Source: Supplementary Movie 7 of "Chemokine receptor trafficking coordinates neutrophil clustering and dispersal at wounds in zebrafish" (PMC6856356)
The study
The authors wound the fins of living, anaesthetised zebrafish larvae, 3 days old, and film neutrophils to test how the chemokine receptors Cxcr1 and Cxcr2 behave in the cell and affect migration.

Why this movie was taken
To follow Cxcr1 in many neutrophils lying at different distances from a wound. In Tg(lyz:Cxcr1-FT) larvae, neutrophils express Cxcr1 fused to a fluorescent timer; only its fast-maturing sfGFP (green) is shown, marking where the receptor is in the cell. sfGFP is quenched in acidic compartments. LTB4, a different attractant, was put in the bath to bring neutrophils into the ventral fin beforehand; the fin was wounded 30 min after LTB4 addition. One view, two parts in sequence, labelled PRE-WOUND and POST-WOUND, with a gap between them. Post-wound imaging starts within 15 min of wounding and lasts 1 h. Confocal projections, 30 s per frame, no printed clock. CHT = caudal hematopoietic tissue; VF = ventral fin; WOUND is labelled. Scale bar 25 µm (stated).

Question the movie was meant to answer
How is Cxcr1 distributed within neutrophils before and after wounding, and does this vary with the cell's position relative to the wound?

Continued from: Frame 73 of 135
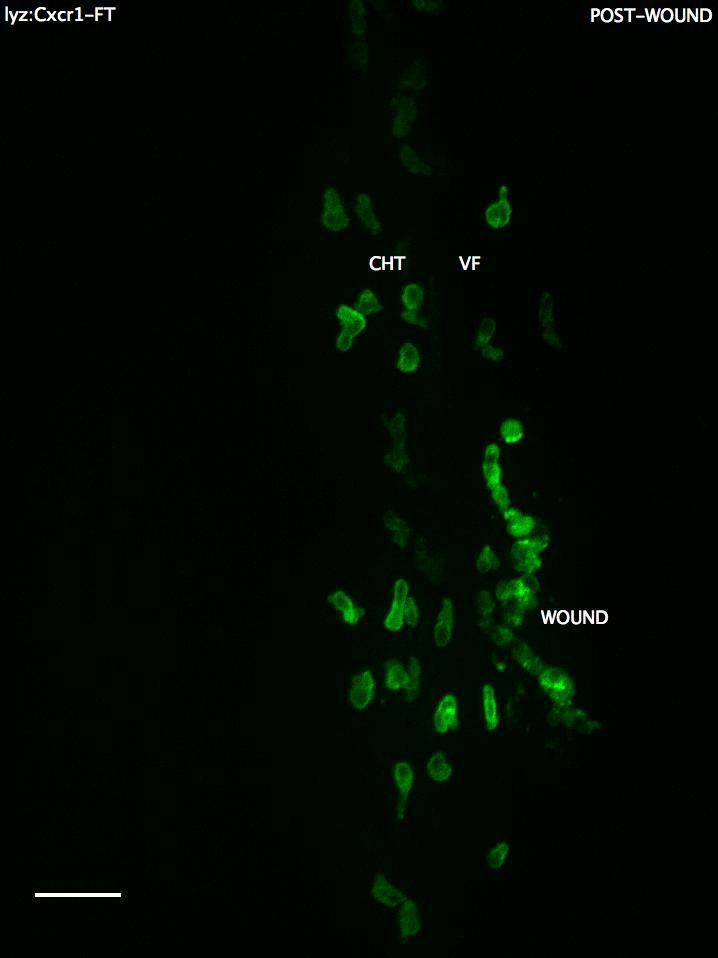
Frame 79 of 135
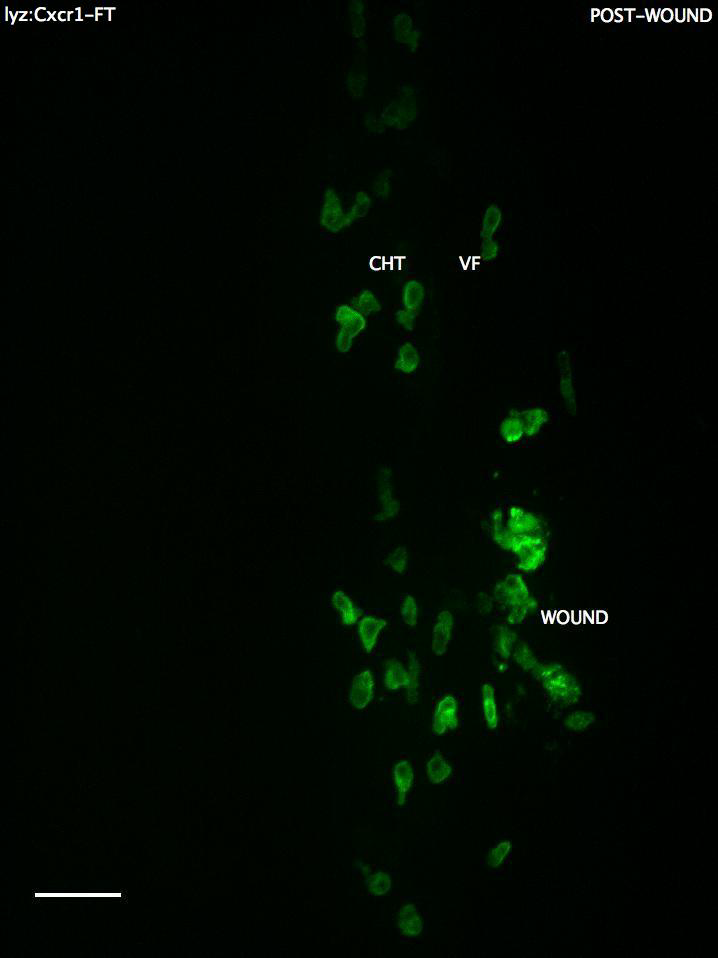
Neutrophils at the wound are packing into tighter clusters as the file along the fin is absorbed within 3 minutes. The trailing cell's front enters the upper cluster first; its body follows, drawing out a thin tail that withdraws as a small bright spot remains behind, probably a membrane fragment shed during rear retraction. Cxcr1 in this mass is in coarse bright patches without clear cell outlines, but overlap prevents separating vesicles from stacked membranes.

Recruitment continues: another fin cell travels about 25 µm, meets the stationary round neutrophil and squeezes around its outer side. It looks patchy while still short of the clusters, so contortion may mimic receptor loss. The most distant bright fin cell pushes a new lobe woundward with its rim intact.

The cell outlying the lower cluster becomes oval and regains a faint edge, favouring flattening over lasting internalisation for its earlier lost outline. A CHT cell turns and moves roughly 10 µm away from the wound, still clearly rimmed, as are the bar-shaped cell and many CHT neighbours.

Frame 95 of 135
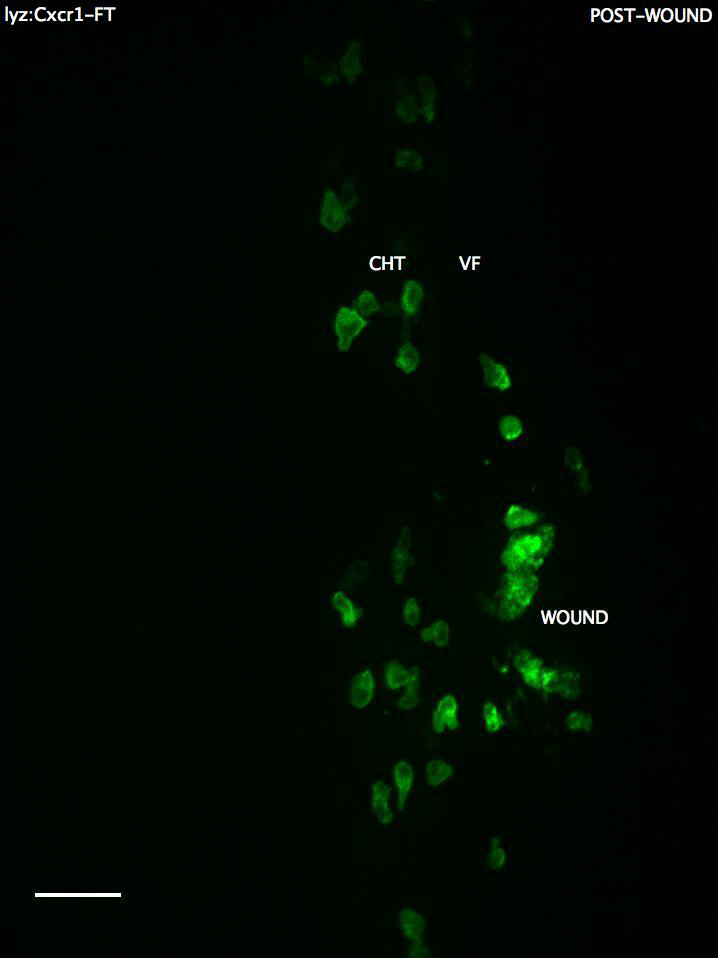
Neutrophils keep arriving from along the fin over these 8 minutes, and the separate groups above the wound label join into one column. The cell that squeezed past the stationary round neutrophil travels roughly 40 µm, crawls down the column's outer side and is lost among its members. Behind it, the most distant bright fin cell covers a similar distance with much of its edge visible, then brightens on its woundward side, perhaps from folded membrane. A dim outer-fin cell advances quickly, then slows short of the column.

The part of the group beside the wound rounds into a compact oval, which midway shows many spots across its body and little rim. This supports Cxcr1 in vesicles, but the oval is about one and a half times the size of a typical CHT neutrophil, so it may be two cells pressed together and some spots could be stacked membrane. A neighbour transiently shows a clear outline, so loss within the column is not uniform.

The long-rimmed bar-shaped cell abruptly shortens and turns patchy in the last 2 minutes; contraction or late internalisation could explain this. Most CHT cells stay rimmed, though one disappears, probably by changing depth or entering circulation.

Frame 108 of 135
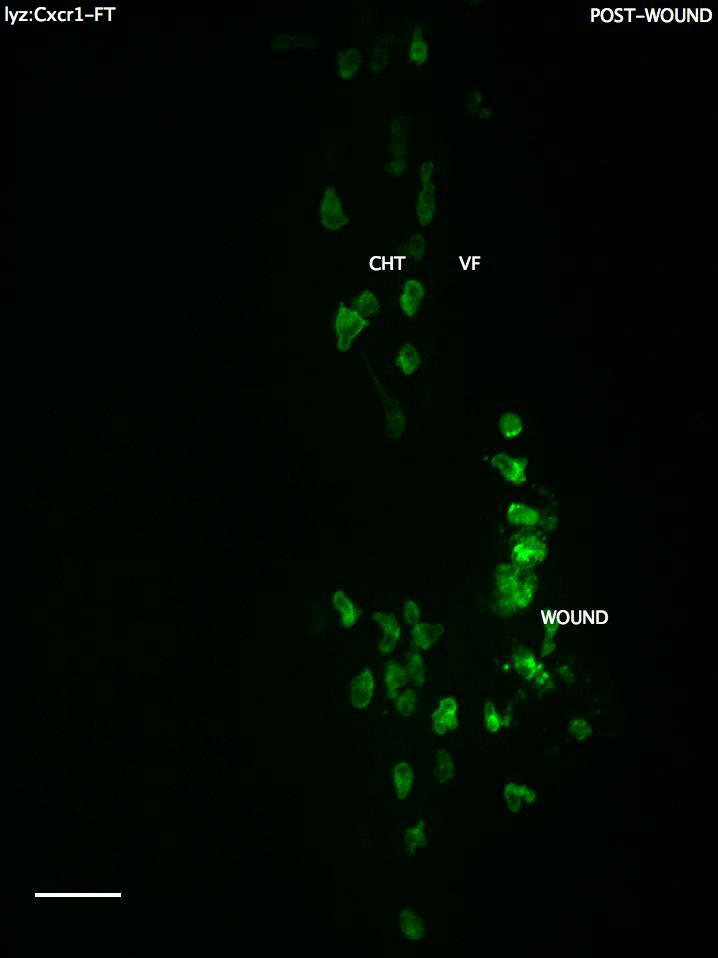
Recruitment now extends into the CHT, where neutrophils converge on the wound's level from both directions over 6.5 minutes. One dim cell crawls roughly 20 µm along the CHT and another comes about 30 µm from the opposite side; both join a group that largely keeps Cxcr1 rims. Wound guidance cues may therefore reach this tissue without clearing surface receptor. A fainter CHT cell draws out a long, thin tail, probably because its rear detaches slowly.

In the fin, the trailing neutrophil squeezes past the stationary round cell, travels nearly 30 µm and shows a clear outline just afterward, so its earlier bright side was probably folded membrane. On the far side of the wound, a rimmed fin cell that had stayed in place since the first post-wound image sets off and covers about 15 µm toward the lower cluster, so a cell can be recruited late and still carry surface receptor. The dim outer-fin cell reaches the column as faint, broken specks.

The column is not a stable mass: gaps open, and a cell leaves its lower end toward the other cluster. The rounded body exposed there, large enough to be more than one cell, remains densely spotted, supporting internalised Cxcr1, although a neighbour briefly shows a ring. The cluster below the label stays speckled.

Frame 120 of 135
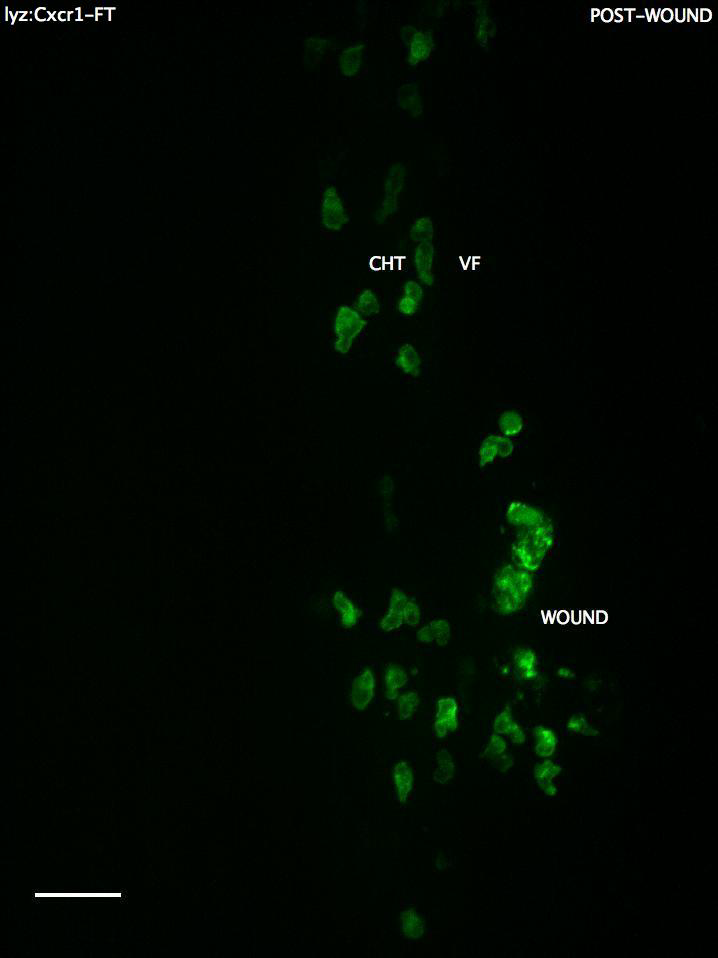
Neutrophils now trade places between wound clusters and also leave them, so recruitment is no longer purely inward. The cell that left the column enters the lower cluster within about a minute; soon after, a spindle-shaped cell, perhaps the same one, exits its far side, travels roughly 15–20 µm and rounds up beside an approaching fin cell. It carries bright patches and some edge signal. Near the stationary round cell, the trailing neutrophil turns back and touches it again, its outline clear. Weakening or competing gradients could explain these departures, though local wandering is equally possible.

The column closes most gaps and remains coarsely speckled, its rounded lower part showing spots without a continuous rim, consistent with sustained receptor internalisation.

In the CHT, the long-tailed cell retracts its tail and crawls over 20 µm toward the wound's level, too dim to judge its rim. Another moves nearly 20 µm the same way with its outline visible, and most neighbours stay rimmed, so the spatial difference persists.

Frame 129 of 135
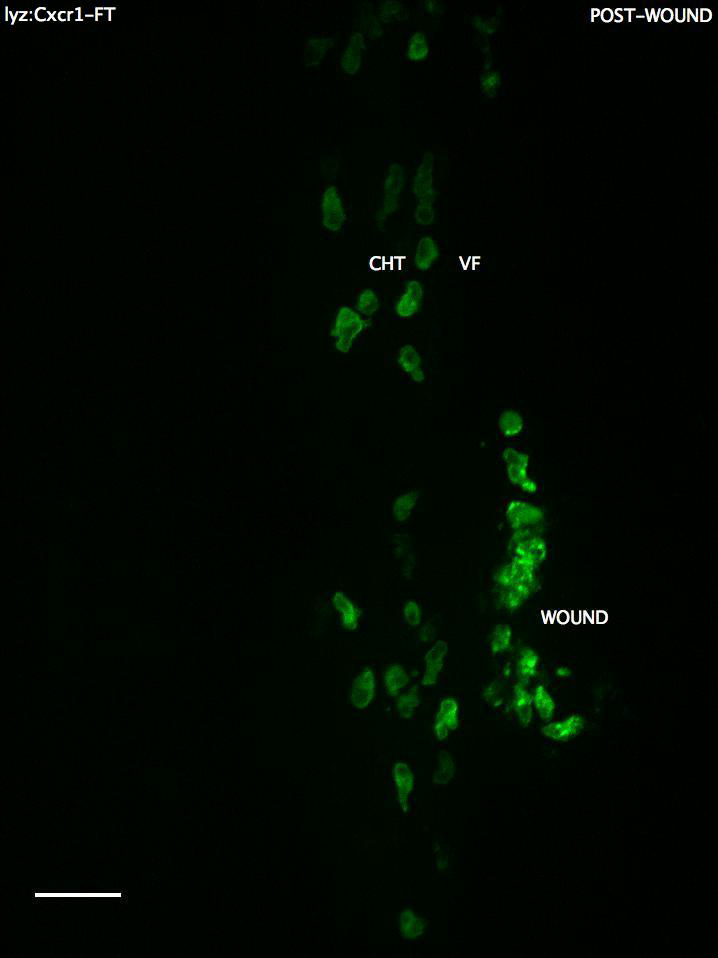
Neutrophils are regathering at the wound, so the departures seen before look more like brief excursions than the start of lasting resolution. Over these 4.5 minutes, the scattered cells below the label bunch together, and the most distant of them moves roughly 15 µm back woundward. The trailing cell leaves the stationary round neutrophil again and extends toward the column, with a bright knob at its front. Guidance from the wound, perhaps reinforced by neutrophil signals, probably still outweighs local wandering.

The column's two parts fuse, and Cxcr1 remains in coarse spots with only occasional ring-like outlines, consistent with continuing internalisation. A dim cell between CHT and wound grows clearer as it nears the lower cluster, probably rising into focus, and becomes patchy there; its faint start leaves its earlier receptor pattern unknown.

In the CHT, traffic runs both ways. A rimmed cell squeezes past its neighbour, leaves the group at the wound's level and crawls away with its outline still visible; it meets the dim, formerly long-tailed cell coming the other way. After about 2 minutes in contact they separate, and from their brightness they have probably passed each other, carrying the rimmed cell about 30 µm away in all. Most other CHT cells keep rims, so the near–far difference in Cxcr1 persists late in filming.

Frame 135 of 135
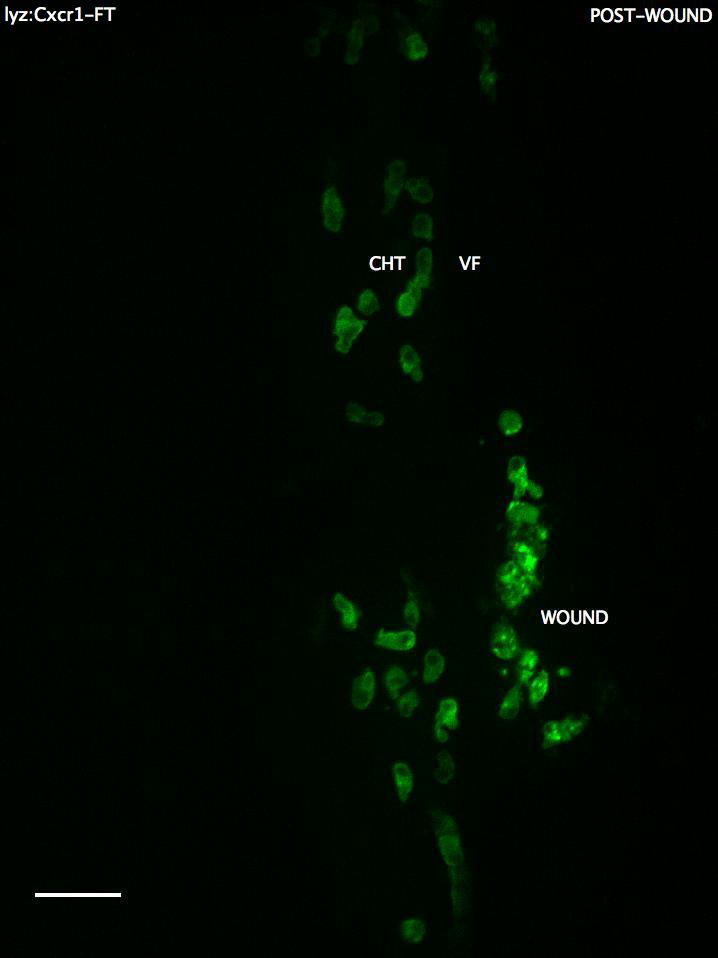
At the end of filming, neutrophils remain gathered at the wound, with Cxcr1 still spotted there and at the rim in most CHT cells. The clearest case is just below the label: the cell that had just arrived from the CHT side enlarges and rounds up over 3 minutes, probably drawing in thin dim parts or rising further into focus, and shows many discrete spots with no continuous rim. It is compact and about the size of one neutrophil, which favours receptor in vesicles, probably after chemokine-driven endocytosis. Since it came into view only minutes earlier, its receptor was either internalised quickly or already inside on arrival. A neighbour keeps some edge signal.

The trailing fin cell touches the column and forks its front. The outermost body, where two cells had met, pulls into two lobes and closes again, either as those cells part and rejoin or as one cell resolves competing protrusions.

CHT movement remains mixed. The cell that had left the group crawls a further 25–30 µm away from the wound's level, while the dim cell it had met stretches toward that level and touches a rimmed neighbour. A rimmed cell and a long, thin one appear only in the last frame, perhaps arriving through vessels. The movie therefore supports local, uneven Cxcr1 internalisation near damage, without directly identifying the compartments.

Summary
Neutrophils crawl using actin-driven protrusion and rear contraction, steered by receptors such as Cxcr1. Ligand-bound receptor can be endocytosed and, in acidic compartments, lose sfGFP signal. Before wounding (frames 1–3, about 1 min), CHT and fin neutrophils reshaped without a shared direction, with Cxcr1 mainly at their edges. The wounding interval was not filmed. Frames 15–135 span the following hour of post-wound imaging, which started up to 15 min after injury. By frame 15, cells nearest the wound were already dim and ragged, while CHT cells recognisable from before kept outlines; more wound cells lost their rims over the next 4 min. From about 8–22 min after frame 15, fin neutrophils converged from both sides and built two clusters with spotted Cxcr1, and a CHT-border cell then crossed into the fin. By 40 min arriving cells had joined the groups above the label into a column; afterwards cells exchanged between clusters, briefly left and regathered. Some CHT neutrophils moved toward the wound's level, others away. At the end, wound cells remained spotted while most CHT cells kept rims.

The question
The movie answers this partly, but supports a clear regional difference. Before wounding, Cxcr1 outlines most neutrophils in both CHT and fin, so LTB4 and entry into the fin do not by themselves clear it (frames 1–3). Afterwards, cells at the wound lose continuous rims and show spots, while most CHT cells stay rimmed (frames 23, 60, 95, 135). Spotted cells of single-cell size, below the label in frames 47–51 and 135, best support internalisation. Companion movies from the same study help: Cxcr2 still outlines many neutrophils in comparable wound clusters, so crowding alone need not hide a rim, and Cxcr1 looks smoother, with few spots, after cxcl8a knockdown than after cxcl8b knockdown, pointing to Cxcl8a as a driver. Distance is not the only factor: the bar-shaped cell stayed rimmed beside the wound for nearly 40 min after frame 15. Missing early minutes, overlapping cells, changing depth and no independent membrane marker prevent a graded or cell-by-cell measurement, and vesicles are inferred.

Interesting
First, wound cells look dim at frame 23, but many carry bright spots by frames 95–135, although settled CHT cells fade by about 20–30% over the hour. Receptor may collect in weakly acidic endosomes, or be recycled or newly made; overlap and rounding may contribute. I am moderately sure of the change, unsure of its cause. Adding an acid-resistant tag and endosome markers to single tracked cells would test this.

Second, two bright fin neutrophils hardly move for the hour. Others squeeze past one of them (frames 43–135), while the upper cluster builds beside the other, nearer the wound (frames 51–135). The second resembles the stopped pioneer cells around which zebrafish swarms can begin (PMC8298094); the first may be confined, firmly adherent or unresponsive. I am fairly sure both stay, though identity rests on position. Photoconversion, together with calcium or actin imaging, could separate these possibilities.

Third, some CHT neutrophils converge on the wound's level with rims intact (frames 95–120), although others, including a rimmed one (frames 120–135), move away. Other attractants, or chemokine too weak to drive internalisation, might guide them. I have low confidence that this is directed. Tracking unwounded controls and blocking LTB4 or Cxcr1 signalling would test it.

